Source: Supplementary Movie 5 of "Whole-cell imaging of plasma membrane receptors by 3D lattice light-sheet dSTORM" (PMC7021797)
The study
The authors use single-molecule localization microscopy and single-particle tracking to measure the distribution and mobility of plasma membrane receptors, including the adhesion molecule CD56 (NCAM), on cultured human cells.

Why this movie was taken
It is a fluorescence recovery after photobleaching (FRAP) experiment on living 293T cells treated with CK666, which binds the Arp2/3 complex and inhibits actin assembly. CD56 is labelled with a far-red fluorescent antibody (the movie description says SeTau647, the FRAP methods say Alexa Fluor 647). The recording is from a cell-cell contact area. Single confocal panel, 63x objective, 37 °C; false colour appears to run from dark blue (dim) to yellow-white (bright). One image every 1.5 s for about 2 min; a small area is bleached at full laser power after three initial images. The white box is probably the bleached area, but it is not labelled. Time is printed in seconds. Scale bar 5 µm.

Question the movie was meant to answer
With actin assembly inhibited, does CD56 signal return to a bleached area at a cell-cell contact, and if so how fast and how completely?

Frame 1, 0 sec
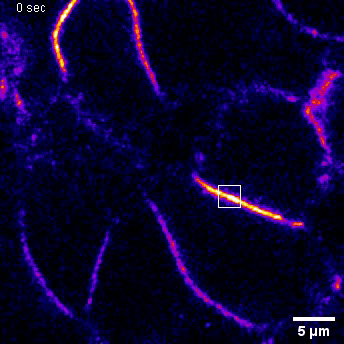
CD56 (NCAM) is an adhesion molecule, known from other work to bind CD56 on a neighbouring cell through its extracellular domains. Its larger isoforms span the membrane and its smallest is GPI-anchored with no cytoplasmic tail (PMC6678613); which one these cells use is not shown here, but only the spanning forms could touch actin directly. In these living 293T cells it is concentrated where cells meet: antibody-labelled CD56 forms thin, nearly continuous lines along the contacts, while the membrane beyond them is faint and patchy. Two apposed membranes seen edge-on would roughly double the signal without any enrichment, so trans-binding probably contributes but is not proven by brightness. Contacts also differ strongly in signal, suggesting unequal CD56 levels, antibody access or membrane orientation. The cell interiors are dark, so most labelled CD56 is still at the surface.

The boxed stretch, nearly 3 µm of a bright contact some 14 µm long, is still intact, which sets the pre-bleach baseline; it is slightly brighter than the longer segment beside it. Bleaching will destroy the dye there, presumably leaving the receptors in place. Signal can then return mainly if labelled CD56 diffuses in from the surrounding membrane and bleached molecules leave; newly delivered receptors would be unlabelled unless free antibody remains. Trans-binding, crowding or antibody crosslinking could hold molecules back. CK666 blocks Arp2/3-driven branched actin assembly, testing whether that network restrains them, although existing filaments and unbranched actin may persist, and this movie alone has no untreated comparison.

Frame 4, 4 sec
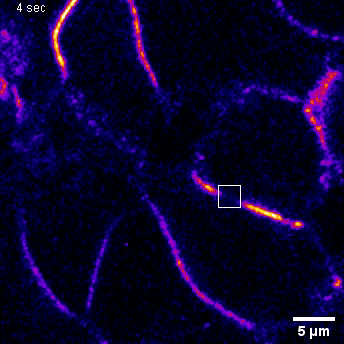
Nearly all the dye on CD56 in the boxed stretch has been destroyed, in both apposed membranes if both carry label. This is photochemical loss, not receptor loss: the stretch held steady brightness through the 3 sec image, then fell to about a tenth of its starting level by 4 sec, while other contacts kept their signal. That confirms the box as the bleach site. The flanking segments stay in line on either side, so the cells probably remain joined across the dark stretch, with CD56 still there but invisible.

The near flanks also dimmed, by about half some 0.5 µm beyond each edge of the box and by about 15% at 1.5 µm, with similar profiles on the two sides. Laser spill or exchange of mobile CD56 during bleaching could both do this, and one image cannot separate them. In all the contact has lost roughly a third of its label. No refilling is evident yet. The shorter flank holds less labelled CD56, and most of its length lies close to the bleach, so diffusive supply may prove unequal from the two sides.

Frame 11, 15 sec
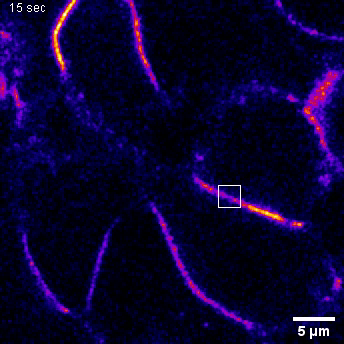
Labelled CD56 is moving back into the bleached stretch, so at least part of the CD56 at this contact is mobile while CK666 is present. A faint trace enters the gap within the first few seconds, links the flanks by about 9 sec, and forms a continuous but still dim line by 15 sec, at about a third of the starting level. At 6–10 sec the signal is strongest near the brighter, longer flank and weakest around the middle, as expected for lateral diffusion inward along the contact; by 15 sec that dip has nearly filled. Membrane delivery or fresh antibody binding would more likely have refilled the stretch evenly from the start.

The short flank loses its bright peak as the gap fills, while distant contacts change little, so it is probably giving up labelled CD56 from a limited reservoir. Filling about 1.3 µm from each edge in roughly 10 s suggests diffusion on the order of 0.1 µm²/s, a rough guess. Trans-binding, if present, therefore does not lock all the CD56 in place. Whether CK666 sped this up cannot be judged here, and recovery is still incomplete.

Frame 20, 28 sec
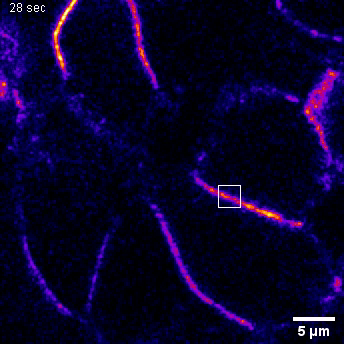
Labelled CD56 keeps spreading along the contact, and the bleached stretch has nearly merged with its neighbours. The line there brightens gradually over these 13 s, and by 28 sec it roughly matches the short flank, with no distinct gap. The long flank is still brightest, but its peak is shorter and less intense. The other strong contacts show no comparable loss, so imaging-induced bleaching alone does not easily explain this. More likely the long flank is supplying CD56 down its concentration gradient, now that the short flank has little excess left to give.

A large share of the CD56 here therefore seems mobile on a scale of tens of seconds with CK666 present. If trans-binding occurs, its bonds are probably short-lived, or bound pairs can move together. The remaining deficit need not mean immobile CD56: bleaching removed labelled molecules from a finite contact, so even full mixing should settle below the starting level. Equalising the whole 14 µm would take minutes at the diffusion rate guessed earlier.

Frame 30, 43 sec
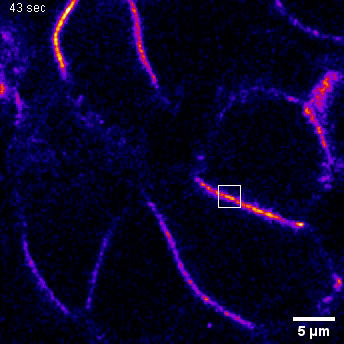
CD56 is still redistributing along the contact, but more slowly than in the first seconds, because part of the gradient that drove the early refilling has been used up. The bleached stretch brightens by about a quarter over these 15 s and now carries bright spots within a continuous line. The long flank loses some of its distinct peak, while the short flank holds its level. That fits label flowing from the long flank into the bleached stretch; there is no clear sign of it spreading on to the contact's nearer end.

The long flank remains brighter, although before the bleach it was slightly dimmer than the boxed stretch, so mixing is not complete. This pace still agrees with diffusion of about 0.1–0.2 µm²/s. The bright spot at the far tip varies in strength but stays brighter than the thin stretch that joins it to the main line, so it seems to be a lasting feature rather than CD56 arriving. Other contacts lose a few percent of their signal, arguing against a general rise in brightness and pointing to slow loss of dye during imaging. How much CD56 is immobile cannot yet be told, because refilling is still under way.

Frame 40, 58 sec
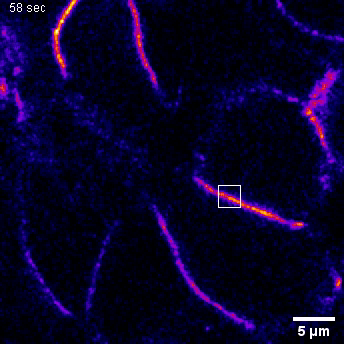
CD56 refilling has slowed so far that the bleached stretch only holds its brightness over these 15 s. That level is not yet an equilibrium: unbleached contacts have dimmed by about 14% since the start, probably because imaging bleaches dye, so a flat signal can hide slow continued entry. The stretch is at about half of its starting brightness, or roughly 60% once that general loss is allowed for. It is already brighter than the short flank, much as it was before the bleach, so exchange with that side is largely complete. The long flank is still about 10% brighter, although it began slightly dimmer, so a gradient remains on that side.

This state about 55 s after bleaching fits a largely mobile CD56 pool with CK666 present, since the bleach itself took about a third of the contact's label and full recovery was not available. A small immobile fraction could still hide behind that loss. The contact keeps its length and course, so CD56 is redistributing within a stable junction rather than because the cells rearrange. The bright spot at the far tip is still there.

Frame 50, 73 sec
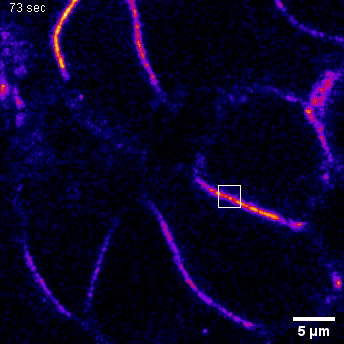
The CD56 at the bleached contact is changing little: over these 15 s the bleached stretch stays a continuous line of similar or slightly greater brightness, with spots that change from image to image. The other strong contacts are level or a few percent dimmer, continuing a slow loss that has reached about 15% since the start. Holding level against that loss means labelled CD56 is probably still entering the stretch slowly.

The long flank still stays slightly brighter than the bleached stretch. A standing excess of CD56 there is an unlikely reason, because before the bleach the boxed stretch was the brighter of the two. The difference is therefore more likely a leftover gradient, and mixing along this side is not finished.

The faint, patchy CD56 on membrane outside the contacts flickers without building up, so the movie shows no sign of contacts releasing much CD56 into it, although a small flow would be hidden by the same dye loss. CD56 therefore seems mobile along a contact that keeps its enrichment, even with CK666 present.

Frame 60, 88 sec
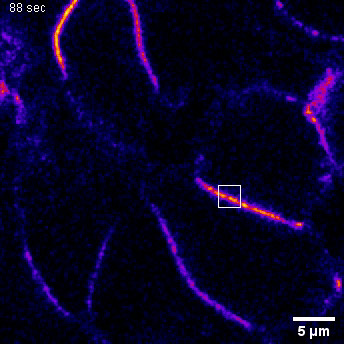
CD56 at the bleached contact is now spread almost evenly along its main length. The bleached stretch has come level with the long flank, whose separate peak has sunk into the rest of the line, while the short flank remains dimmer, as it was before the bleach. The bleached stretch itself gains only about as much as the image-to-image flicker, so the evening-out comes mostly from the long flank falling. That fits a slow last phase of mixing in which the long flank gives up the remaining excess.

The other strong contacts are level or a few percent dimmer over the same interval, so neither general brightening nor imaging loss alone explains a long-flank peak that falls by about a tenth. The faint CD56 on membrane beyond the contacts again shifts in small patches without building up, probably because few labelled molecules are sampled per image and the membrane moves slightly through focus. With CK666 present, CD56 still appears largely mobile within the contact while the contact itself keeps its enrichment.

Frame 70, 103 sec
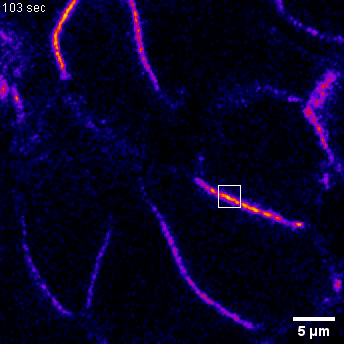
CD56 at the bleached contact has regained its original pattern, at lower brightness: the bleached stretch is again about a tenth brighter than the long flank, the same proportion as before the bleach. Any gain over these 15 s is within flicker, while the long flank sinks slightly further. No persistent dark segment marks the bleach site, so any CD56 pool held in place for the whole recording is probably small with CK666 present.

Unbleached contacts have by now lost about a fifth of their signal, probably to imaging. The bleached contact as a whole has lost only about a tenth since just after the bleach, so labelled CD56 is probably also entering from membrane outside the imaged line, such as the contact above and below the focal plane or the membrane beyond its ends. A small focus change could add to this.

The contact still ends abruptly, with only faint CD56 on the membrane beyond. At the mobility inferred here, molecules could travel several micrometres in 100 s, so the enrichment must be maintained, unless the membrane simply tilts out of edge-on view at the ends. Reversible trans-binding could keep CD56 denser here while individual molecules enter and leave in balance.

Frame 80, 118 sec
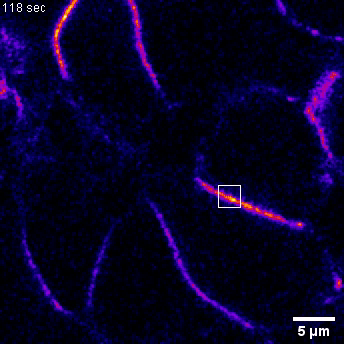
CD56 at the bleached contact stays in its mixed state to the end of the recording. The bleached stretch remains slightly brighter than the long flank, as before the bleach, with no dark segment and no trend beyond flicker over these 15 s. Other contacts keep their course but are now about 23% dimmer than at the start, so the level plateau is partly a balance between slow entry of label and imaging loss.

With CK666 present, then, CD56 signal returns within tens of seconds and evens out along the contact within about 1.5 min. The spreading is described by diffusion of roughly 0.15–0.2 µm²/s along the contact, an estimate that depends on how much label also enters from outside the imaged line. The stretch ends at about 60% of its starting brightness, or nearly 80% allowing for imaging loss, and the contact as a whole stands at the same fraction. The shortfall is therefore shared with the unbleached flanks, as expected for label lost to the bleach, and any immobile fraction is probably small. An untreated contact is needed to tell whether branched actin normally slows CD56.

The spot at the far tip is still present and has dimmed along with the rest, so it may be a small CD56-rich patch or a membrane fold.

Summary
CD56 (NCAM), an adhesion molecule, is concentrated where these CK666-treated 293T cells meet, although two membranes seen edge-on also add signal. Between 3 and 4 sec, bleaching destroyed the dye in a boxed stretch nearly 3 µm long and dimmed about 0.5 µm beyond each edge by half or more. The 14 µm contact lost roughly a third of its label, presumably with the receptors left in place. Labelled CD56 then entered from the flanks, linking them by about 9 sec and forming a dim line by 15 sec. At 6–10 sec the line was strongest near the brighter, longer flank and weakest around the middle, and the short flank dimmed as the gap filled, which points to lateral diffusion rather than even delivery from inside the cell. By 28 sec no distinct gap remained. The stretch nearly stopped brightening after about 43 sec, while the long flank kept falling until the two matched at about 88 sec and the original proportions returned by about 103 sec.

The contact kept its course throughout, so CD56 exchanged within a stable junction. Unbleached contacts dimmed steadily, by about 23% over the recording, probably because imaging bleached dye. The late plateau is therefore partly slow entry of label balancing that loss. The bleached contact as a whole lost only about a tenth after the bleach, so some labelled CD56 probably also arrived from membrane outside the imaged line.

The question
Yes: with CK666 present, CD56 signal returns to the bleached contact. Raw brightness climbs from about a tenth of its starting level to a third at 15 sec, just over half at 43–58 sec and 60% at 118 sec; the raw rise is half complete about 15 s after the bleach. Allowing for the dimming of unbleached contacts, the final level is nearly 80%, the same fraction as the whole contact. Relative to its flanks recovery is complete by about 103 sec, so any immobile fraction is probably small. Diffusion of roughly 0.15–0.2 µm²/s describes the spreading.

These values come from display brightness in one cell, so they are estimates. Without an untreated contact, the movie cannot show whether actin inhibition changed the recovery, or even in which direction. In B cells, CK666 lowered B cell receptor mobility (PMC6978525), so freer movement cannot be assumed.

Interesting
1. CD56 stays enriched although it is mobile. The contact ends abruptly at 0 and 118 sec. Reversible trans-binding could hold CD56 there, but membrane tilt could mimic an end. Confidence is moderate. Bleaching the whole contact would test exchange with outside membrane; binding-deficient CD56, a general membrane dye and 3D imaging would separate binding from geometry.

2. A bright spot at the far tip, joined to the main line by a dimmer stretch, is present in every image. It could be a CD56-rich patch, a membrane fold or a partial diffusion barrier. That it persists is clear; the cause is a guess. Bleaching the spot alone, with a membrane dye as reference, would show whether it exchanges.

3. One unbleached contact forms a broad band whose inner bright spots change between frames, unlike the thin lines. It may be a tilted contact or interleaved protrusions. That the contact is different is clear; the cause is a guess. Z-stacks with differently labelled neighbouring cells would decide.

